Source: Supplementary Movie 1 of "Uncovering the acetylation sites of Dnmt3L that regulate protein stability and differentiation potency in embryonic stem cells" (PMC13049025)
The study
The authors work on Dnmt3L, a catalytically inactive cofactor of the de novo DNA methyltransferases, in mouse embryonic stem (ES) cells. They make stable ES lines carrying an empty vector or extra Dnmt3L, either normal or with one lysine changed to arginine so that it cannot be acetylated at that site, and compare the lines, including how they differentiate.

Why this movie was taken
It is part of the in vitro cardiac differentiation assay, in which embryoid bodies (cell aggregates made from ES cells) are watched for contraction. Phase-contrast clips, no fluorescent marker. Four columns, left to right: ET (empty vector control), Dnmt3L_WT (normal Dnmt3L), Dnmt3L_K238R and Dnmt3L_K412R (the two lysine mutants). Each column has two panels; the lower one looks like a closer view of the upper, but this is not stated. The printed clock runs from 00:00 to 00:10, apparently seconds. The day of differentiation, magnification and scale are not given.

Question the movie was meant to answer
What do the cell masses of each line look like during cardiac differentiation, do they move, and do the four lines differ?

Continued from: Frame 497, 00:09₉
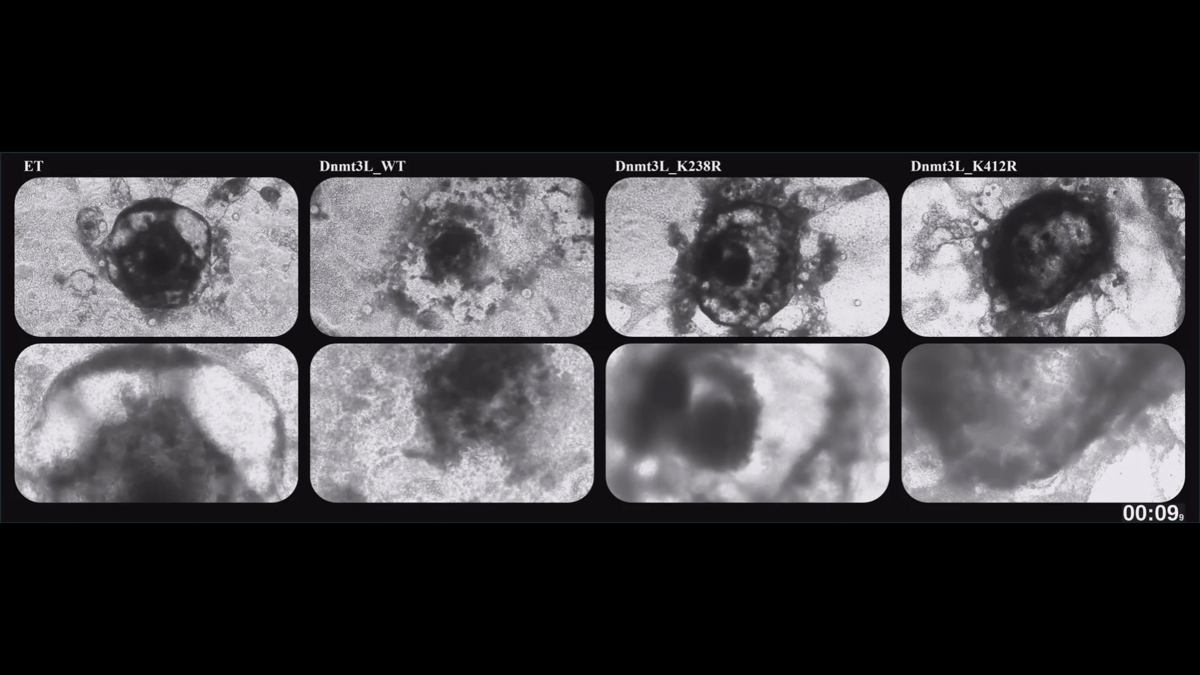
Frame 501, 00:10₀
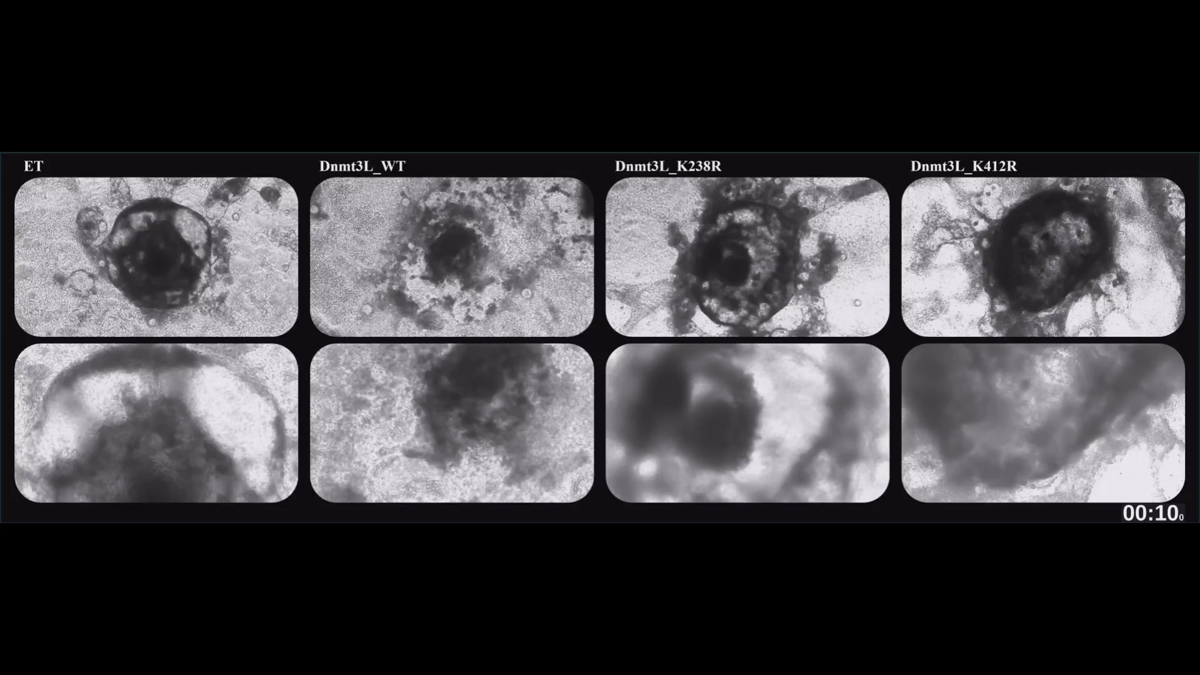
The control core ends the clip in mid-beat: its flank has just released and its notched margin finishes sinking away from the wall. The WT clump edge is settling back after its last jump. The K238R inner mass and the K412R rim are resting.

Over 10 s all four bodies have beaten, with recoil each time. WT contracted 13 times, about every 0.77 s; the control 10 times, about every 1.0 s; K238R four times, about every 2.3 s; and K412R four times after the one already under way at the start, about every 2.4 s. K238R moved most visibly, and WT and K412R so little that the eye easily misses them. Amplitudes cannot be compared as force, because magnification, focus and tissue thickness differ. The lines differ in architecture and in rate here, but one body each cannot assign either to Dnmt3L acetylation. Counts of beating bodies, calcium imaging and troponin staining would show how many cardiomyocytes each line makes and how well they are coupled.

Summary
Mouse embryoid bodies differentiate from ES cells, and some of their mesoderm becomes cardiomyocytes whose spontaneous firing raises calcium and shortens coupled cells together. In the closer views all four bodies contract rhythmically, each at its own rate. The control (ET) core beats about once per second: one flank draws in, and roughly 0.1 to 0.4 s later it springs back as the notched margin sinks (0.9, 1.9, 2.9, 4.0, 4.9, 5.8, 6.9, 7.9, 8.9 and 9.9 s), then the core eases outward. The WT clump edge and the loose sheet beside it jump 13 times, about every 0.77 s. The K238R inner mass contracts at about 1.9, 4.2, 6.5 and 8.9 s, each time swinging one way, overshooting to the other and settling. The K412R rim pulls inward at about 0.2, 2.3, 4.7, 7.1 and 9.4 s. Landmarks outside the bodies stay still, and the four rhythms differ within the same frames, so vibration, focus drift or video refresh cannot explain them all.

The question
The movie shows that all four lines can form beating tissue. Architecture differs throughout: ET and K238R are walled with clear spaces, K412R has a thick rim, and WT is a flattened clump without a wall or cavities. The authors describe the WT bodies as flattened without organized cavities, in contrast to round, contractile control and mutant bodies. The flattening is plain, but this WT body is not silent; its movement is small, lies mostly in the loose sheet and clump edge, and is the fastest of the four. K238R moves most. WT and K412R beating was not detectable in the wider views, and K412R's relaxation times are blurred by compression. Magnification and focus differ, so amplitude is not force. The clock may not be real time, and one body per line cannot establish a genotype effect.

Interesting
First, K238R swings past its resting position in every beat, and the two faces of the control core move in sequence. Damped tissue should not overshoot by itself, so two groups of cardiomyocytes may fire in turn through weak gap-junction coupling. Confidence is moderate; calcium imaging with connexin 43 staining would test it.

Second, the rates span about 25 to 78 per minute if the clock is real time. Purified mouse ES-derived cardiomyocytes averaged 43 per minute in another study (PMC4575154), and in clusters of mouse embryonic or human ES-derived cardiomyocytes the shared interval was longer than that of most single cells (PMC8178324). Cluster size and coupling may therefore set these rates as much as genotype. Confidence is low; rates from many bodies per line, with and without the If blocker ivabradine, would separate the two.

Third, extra Dnmt3L goes with the loss of wall and cavities in WT but not in either mutant, which would fit acetylation being needed for that effect. In other work Dnmt3l is quickly silenced as ES cells differentiate, and its loss gives small, irregular, fragmented embryoid bodies (PMC6326784), so both too little and too prolonged Dnmt3L might disturb assembly. The outer layer of cystic bodies expresses endoderm markers (PMC4454777), so endoderm formation is one candidate step; cohesion and spreading are others. Confidence is low; blinded scoring of many bodies, with GATA4, SOX17, laminin and E-cadherin staining and equal Dnmt3L levels confirmed, would test it.

